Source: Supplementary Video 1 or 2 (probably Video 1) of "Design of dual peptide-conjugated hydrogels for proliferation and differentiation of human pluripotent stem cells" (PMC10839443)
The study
The authors graft pairs of short peptides, derived from different extracellular matrix proteins, onto poly(vinyl alcohol) hydrogels. They test these as synthetic, xeno-free surfaces for growing human pluripotent stem cells and for differentiating them.

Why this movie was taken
Human induced pluripotent stem cells (line HPS0077) were grown for ten passages on a dual-peptide hydrogel, then put through a cardiac induction protocol (GSK-3β inhibitor CHIR99021, then Wnt inhibitor IWR-1; followed to day 19). The movie shows the resulting culture. The hydrogel carries a laminin β4 peptide plus either a fibronectin peptide (Video 1) or a vitronectin peptide (Video 2). Single panel, transmitted light; no fluorescent marker is mentioned, so the colours are not labels. The day of filming, frame interval, playback speed and scale are not given.

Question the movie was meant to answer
What do the cells in the culture do after cardiac induction; is there any movement, and if so where and with what timing?

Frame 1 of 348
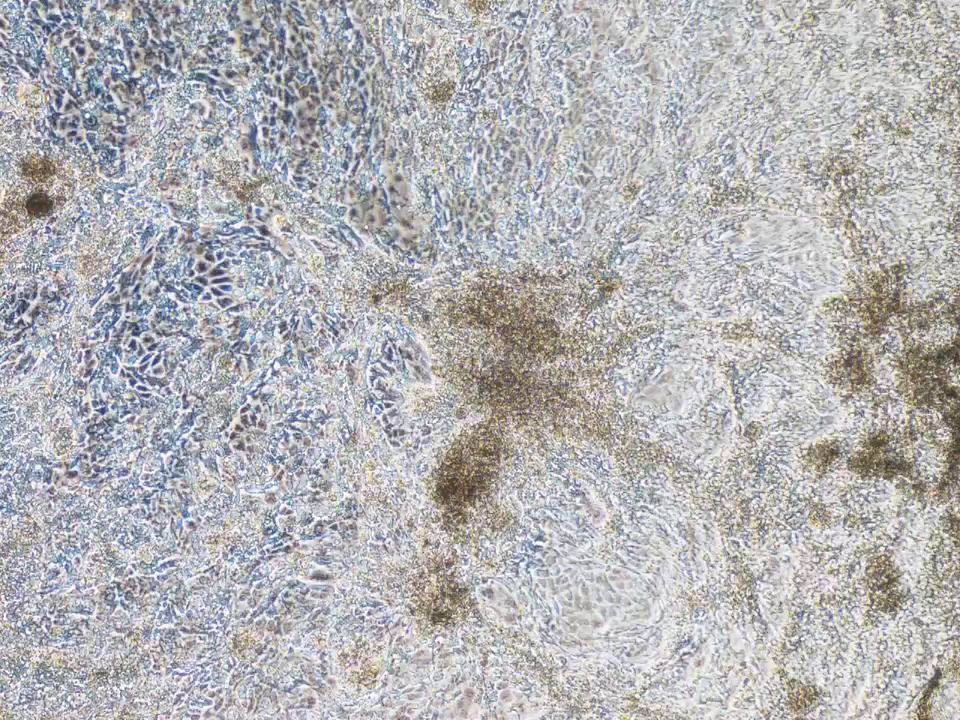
The culture is a crowded, mixed tissue grown from human iPSCs. CHIR99021 activates Wnt signalling by blocking GSK-3β, which pushes pluripotent cells toward mesoderm; IWR-1 then shuts Wnt down, which favours cardiac progenitors. In other cultures, the resulting cardiomyocytes fire spontaneously: calcium entry triggers release from the sarcoplasmic reticulum, sarcomeres shorten, and gap junctions pass the excitation on so that neighbours contract nearly together. The peptide-grafted hydrogel must hold the cells through integrins and other receptors while they pull. The movie asks whether any of this tissue contracts, where, and with what rhythm.

At this moment the cells have covered the surface and sorted into several arrangements. Flat, cobblestone-like cells with distinct borders spread on one side, elongated cells align in streams and curl around smoother, thinner islands, and cells have piled into dense mounds that pass little light. Extensions from the central mound reach into the surrounding layer, so the two are probably mechanically linked. The mounds are plausible sites for cardiomyocytes, though dense or dying cells would also look dark, and the flat and elongated cells may be non-cardiac. Shape alone cannot settle identity, and a single frame cannot show beating.

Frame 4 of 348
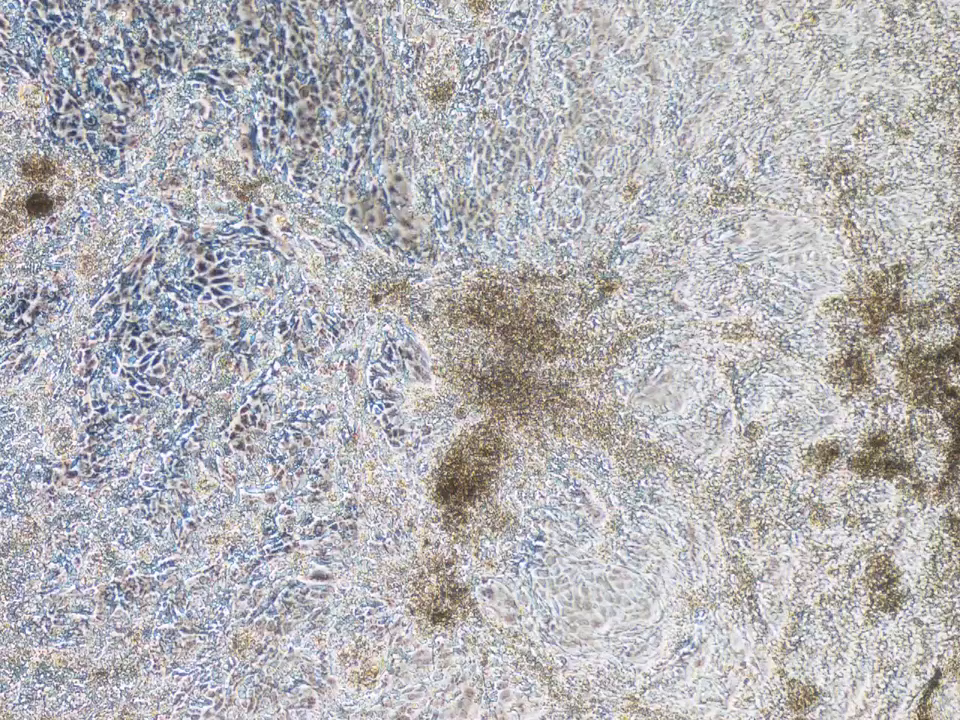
The tissue stays mechanically quiet over these four frames: the central mound, the strands running out from it, the denser masses beyond and the cobblestone cells all keep their positions and outlines. Nothing shortens or recoils, and no neighbouring cell is visibly tugged.

This does not yet count against cardiomyocytes. Cells that beat spend much of each cycle relaxed, with calcium pumped back into the sarcoplasmic reticulum while pacemaker currents slowly bring the membrane back to threshold. Three frame steps, at an unknown frame rate, could easily fall within one such pause. The same stillness would also fit tissue that never contracts, or shortening too small to see at this magnification. The interval therefore serves as a resting reference: if the mounds are contractile and coupled to the layer around them, later frames should show them and their strands shift and then return to these positions.

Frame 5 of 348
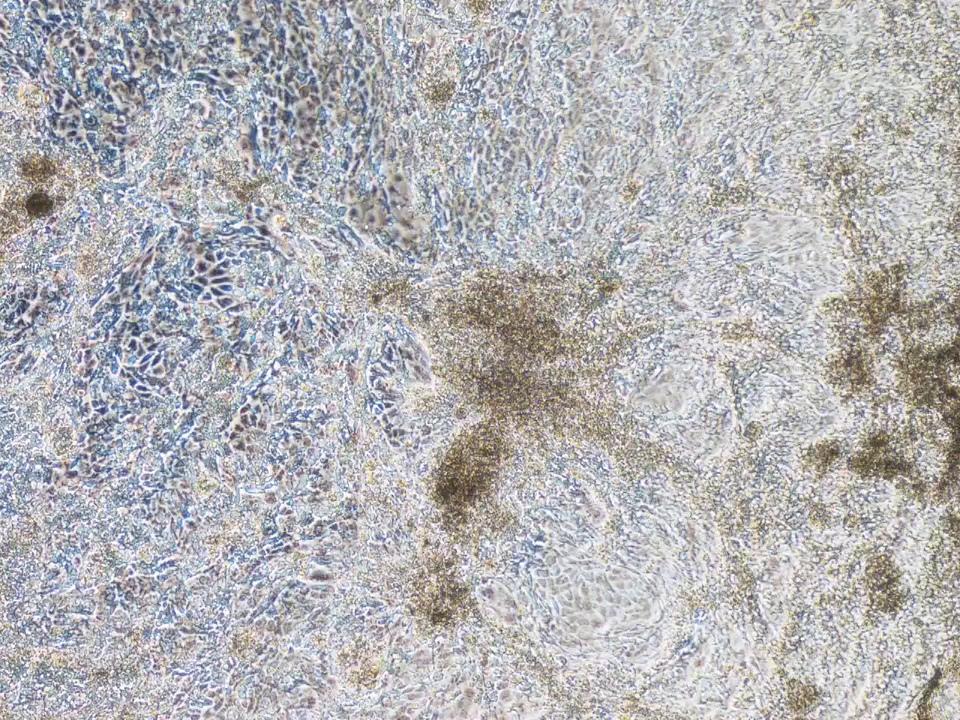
The tissue is still at rest. Over this single frame step the cobblestone cells and the elongated cells beside them keep the same borders and spacing, and the central mound and its strands hold their positions. No cell shortens, and none is stretched by a pulling neighbour.

The cobblestone patch would be an informative place to see a contraction, because its sharp cell borders would reveal even a small passive tug from the mound if the two are mechanically coupled. Its stillness means that no detectable pull reaches it at this moment. That fits a pause between beats as well as it fits non-contractile tissue, and one more frame at an unknown frame rate cannot separate the two. The resting reference from the earlier frames therefore stands.

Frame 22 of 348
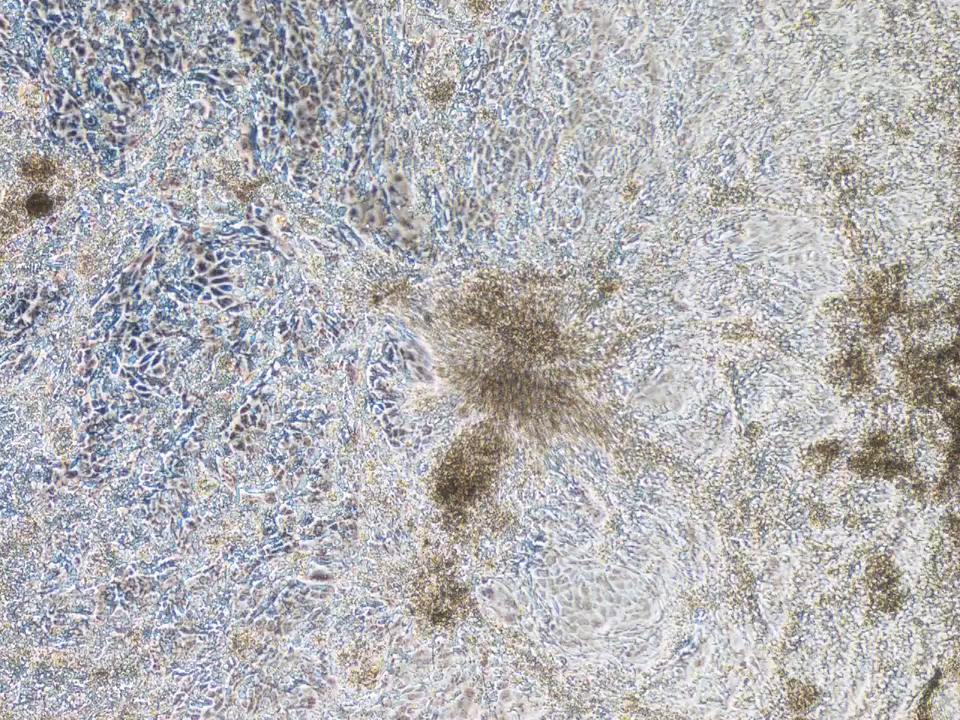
The central mound contracts, and a smaller focus moves just before it. At about frames 15 to 17, cells where thin strands meet, between the mound and the distant masses, begin to draw toward their own junction. Their shift is slight, about a tenth of the mound's, but it converges locally and partly runs away from the mound, so the mound is not simply pulling them. The mound stays at rest until frame 20. By frame 21 its lower flank has moved inward by more than half its eventual excursion, and at frame 22 the cells smear along lines fanning around a shared lower-middle centre.

An onset this abrupt is too fast for crawling and fits cardiomyocytes firing together, with calcium released in each cell and excitation passed through gap junctions, though neither is visible here. The junction cells may lead electrically or simply move sooner; video compression can also blend faint motion across a few frames. The neighbouring island's edge and the near end of the lower lobe shift toward the mound, probably pulled passively. The dense distant masses stay still. Relaxation and repetition are still needed to call this beating.

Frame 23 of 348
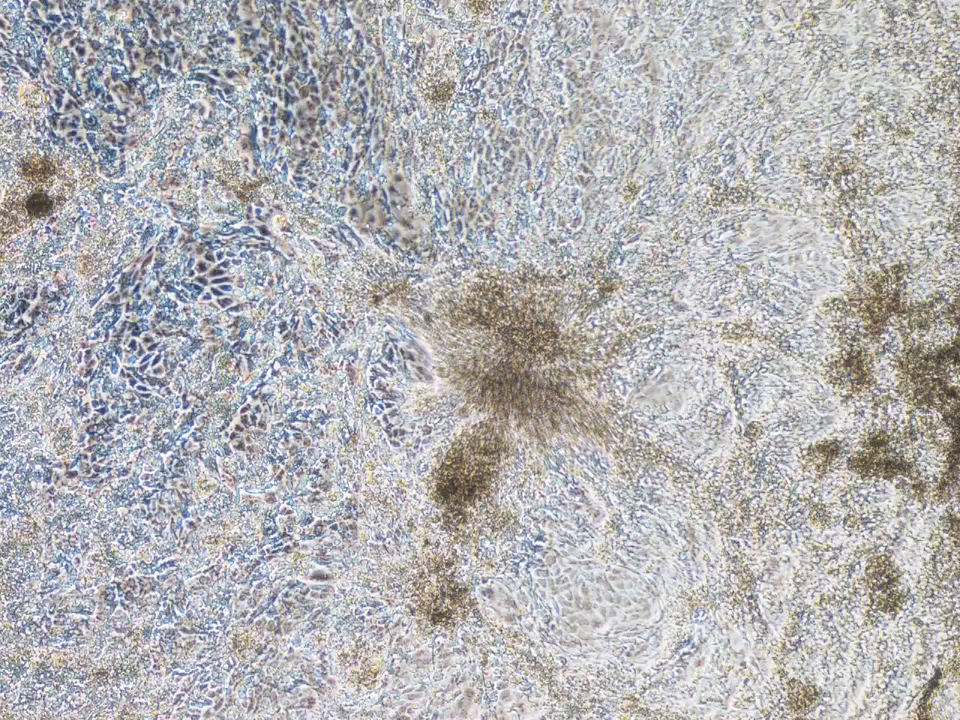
The mound shows no further measurable step of its contraction here. The same smears fan around the same point in its lower middle, the strand bases and the edge of the neighbouring island keep the same blur, and the lobe below stays sharp.

This should not be read as a held contraction. Cells paused at peak shortening would look sharp, and cells still shortening would have moved on, so the unchanged streaks probably mean this frame largely repeats the previous exposure. If so, the camera sampled the tissue more slowly than the movie plays, and frame counts can time the contraction only coarsely.

The mound is therefore still caught in mid-movement. Its peak shortening and its relaxation, when cardiomyocytes would pump calcium back into the sarcoplasmic reticulum and the stretched surroundings would recoil, have yet to be seen.

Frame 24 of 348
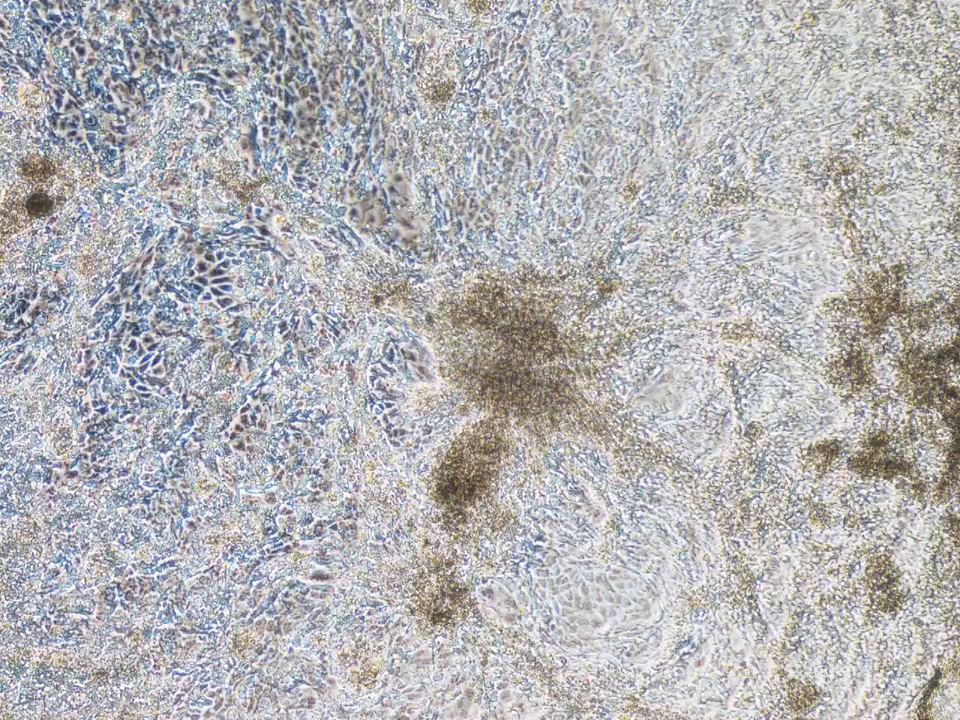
The mound's shortening has slowed and is at or very near its peak. Its cells, smeared a frame ago, are mostly resolved again as grains, with only slight blur left in the middle and along the lower flank. The mound is also more compact, with its lower flank and left side drawn toward the centre, as the inward shift at frame 21 already showed. It also fits frame 23 being largely a repeated exposure.

In cardiomyocytes, shortening slows as cross-bridge force comes to balance the load from stretched neighbours and substrate attachments, while calcium is already being pumped back into stores. That balance is probably what halts the mound here. The neighbouring island's edge has moved toward the mound by about a fifth of the mound's own excursion. The lower lobe follows too: its near end is drawn upward by about a third of that excursion, its far end much less, so the lobe is stretched, as expected of passive tissue. The flat layer farther away stays put. Relaxation has not clearly been seen, so a return to the resting shape remains the key test.

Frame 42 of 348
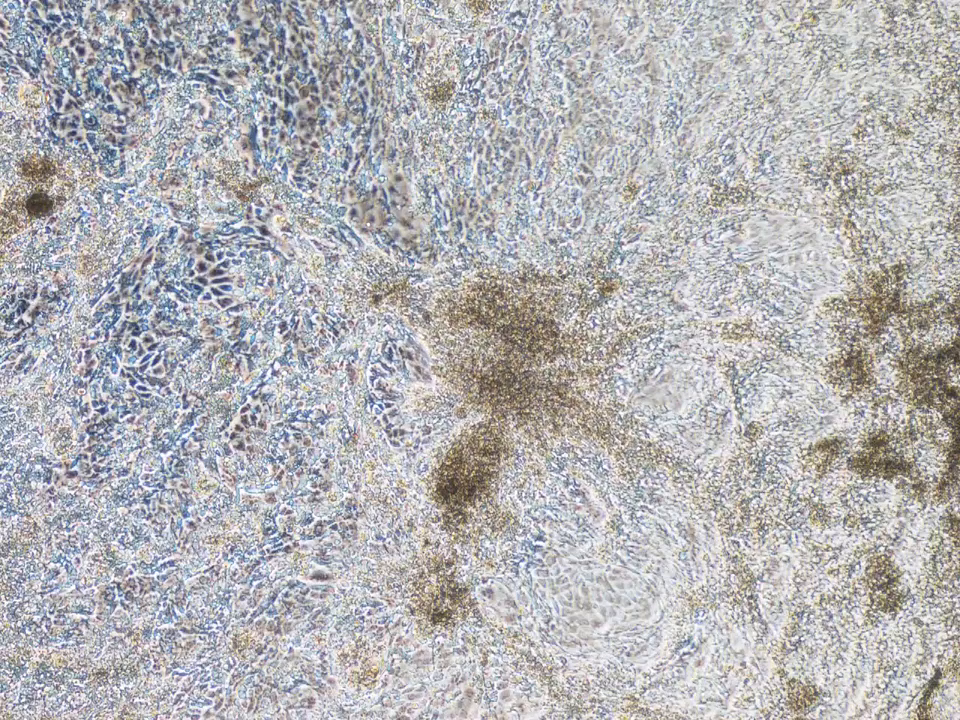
The mound has nearly relaxed, completing the main course of its first contraction cycle. It holds peak shortening until about frame 27 and has begun to re-lengthen by frame 29. Its cells smear around the same lower-middle centre near frame 33, already about halfway back, and by frame 36 the fast phase is over. At frame 42 the grains are sharp and about a tenth of the shortening remains. The neighbouring island's edge moves back outward with the mound, which supports passive mechanical coupling.

A brief hold followed by fast, then slowing, re-lengthening fits cardiomyocyte relaxation: SERCA and sodium-calcium exchange lower calcium, cross-bridges detach, and stretched neighbours and matrix probably recoil. Dying or crawling cells would not reverse this way. The lower lobe, dragged toward the mound at the peak, returns as the mound lets go. The cells at the strand junction also spread apart again, starting slightly before the mound, so contraction is probably not confined to the mound, although that is where nearly all the force shows. The dense distant masses show no beat. One cycle is not yet rhythm; a repeat is needed.

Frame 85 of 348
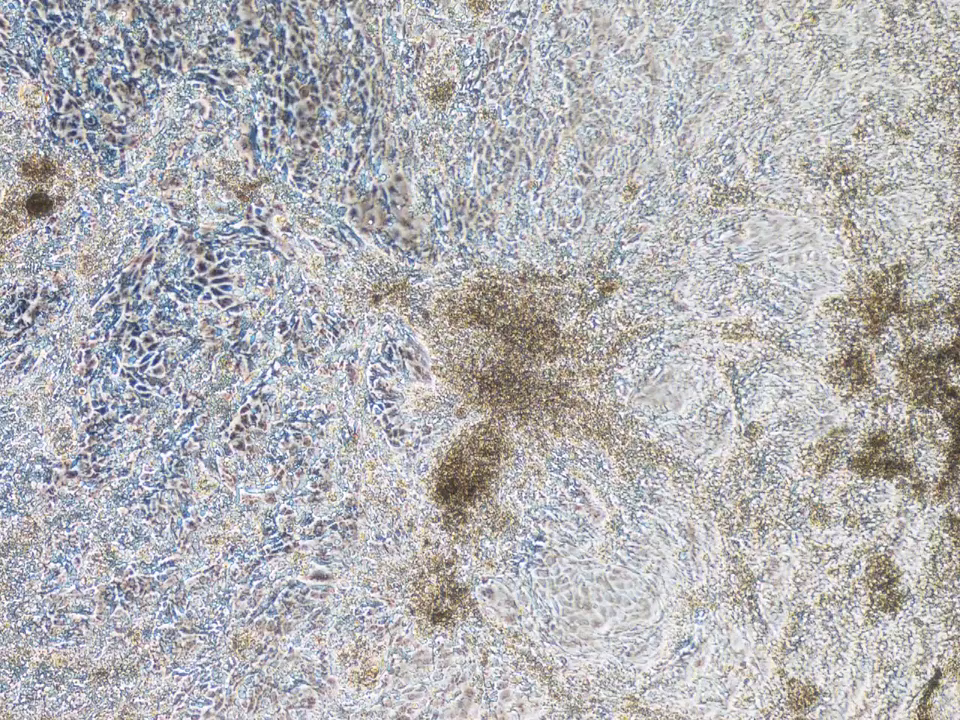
The mound is in a long pause between possible beats, although it has not quite finished relaxing when the pause begins. The last tenth of its shortening drains away slowly: about half of it is gone by frame 50 and nearly all by frame 85. The neighbouring island's edge and the strand bases drift back with it. So slow a tail outlasts an ordinary twitch and probably reflects viscous recoil of cells, matrix and hydrogel, though slow removal of residual calcium could contribute.

No second contraction occurs. The first cycle took roughly 20 frames from onset to near-complete relaxation, so a second of similar length would have shown. In other iPSC-derived cardiomyocytes, low resting calcium keeps cross-bridges off while pacemaker currents and spontaneous calcium release bring the membrane toward threshold. Slow pacemaking probably sets this pause, though a single irregular contraction is not excluded. The full recovery of shape suggests that the cycle left no visible tearing or detachment from the hydrogel. The strand junction, the distant masses and the flat layer show no beat of their own in this interval.

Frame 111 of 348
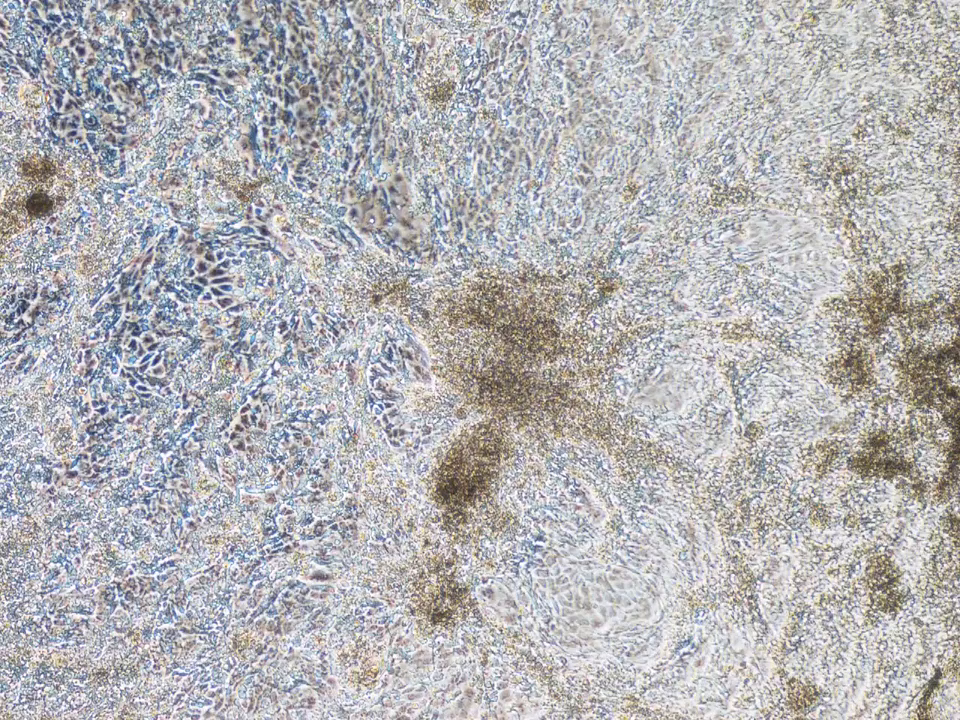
The pause ends and a second beat begins, first outside the mound. From frame 85 to frame 106 the mound, its strands and the island's edge are at rest. From frame 107 the cells where the strands meet, between the mound and the distant masses, draw toward their junction again, and they have converged fully by frame 110. The mound's lower middle and lower flank then start to shift at frames 110 to 111, by less than a tenth of a full contraction, while its upper part has not yet moved.

The order is the same as in the first beat, so the strand junction and the mound are probably linked electrically, with the junction exciting the mound or both following a third site. The junction cells could also lead only because they carry less load; voltage is not measured, and compression makes a lead of a few frames uncertain. The new onset comes about 90 frames after the first, so rest far outlasts contraction. Such a long wait fits slow depolarisation by pacemaker currents and calcium release better than slow recovery from the previous beat.

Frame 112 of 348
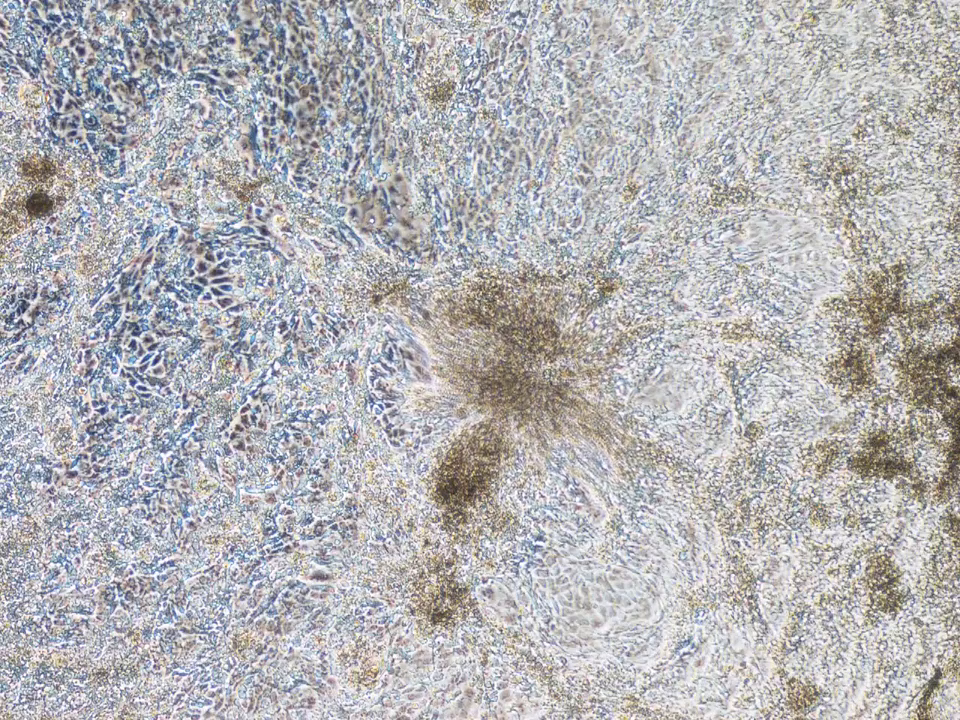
The mound's second contraction now takes hold across its whole width, so its first was not an isolated event. Only the lower middle and lower flank had begun to draw in by frame 111; one frame later nearly all its cells smear around the same lower-middle centre, and the lower flank is about a third of the way to its full shortening. The motion is inward.

The first onset fell at frame 21 and this one at about frame 110, so the two are about 90 frames apart. That interval fits slow spontaneous pacemaking, though a third beat is needed to judge regularity. The lower mound moving a frame or two before the upper part could reflect excitation spreading through gap junctions, or simply a lower load there; sampling is too coarse to decide.

The strand bases, the neighbouring island's edge and the layer bordering the lower strand blur too, probably pulled passively, and the near end of the lower lobe begins to follow. The strand junction is already fully drawn in on its own. The dense distant masses stay still.

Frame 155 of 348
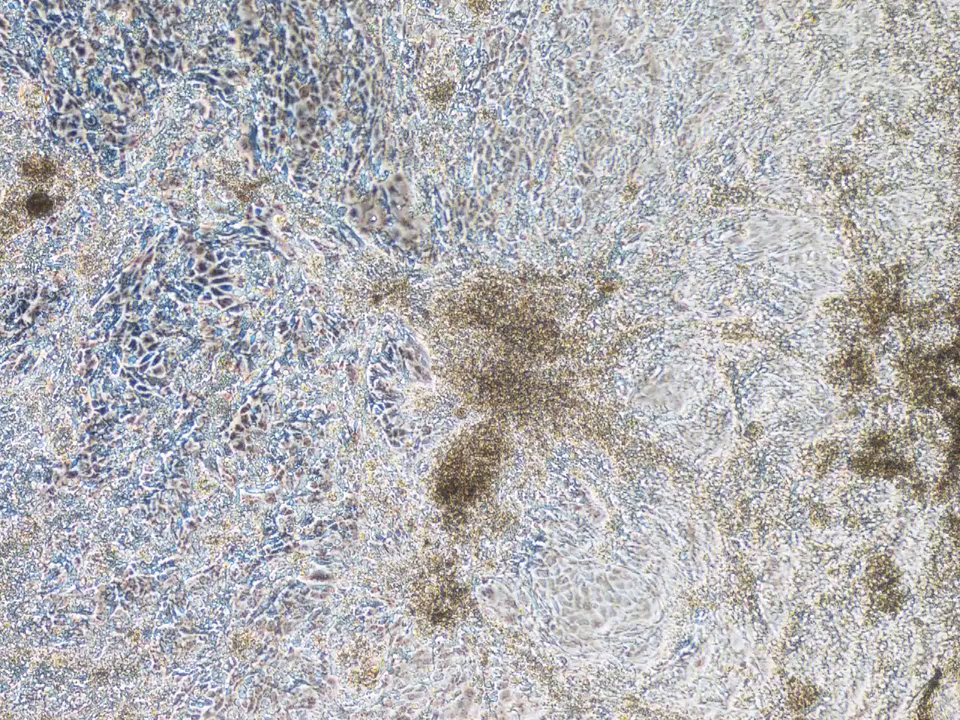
The mound completes a second beat and returns almost to rest, following nearly the same course as the first. It reaches peak shortening near frame 119, with the flanks and the neighbouring island's edge drawn inward. Fast re-lengthening follows between frames 122 and 127, blurring the lower flank, and by frame 133 only about a tenth of the shortening is left, a little over 20 frames after onset. That remainder shrinks to a few percent by frame 155, repeating the slow tail seen after the first beat. Peak shortening is within several percent of the first.

Such repeatability fits coupled cardiomyocytes, in which each action potential triggers a similar calcium release and the long pause gives SERCA ample time to refill the stores. Recovery of the resting shape suggests that the attachments and stretched neighbours return elastically, with some viscous lag.

The lower lobe is pulled toward the mound and released with it. The strand junction lets go from about frame 115, before the mound does, and the dense distant masses do not beat. If the roughly 90-frame interval holds, a third contraction should begin near frame 200, which would test whether the pacemaking is regular.

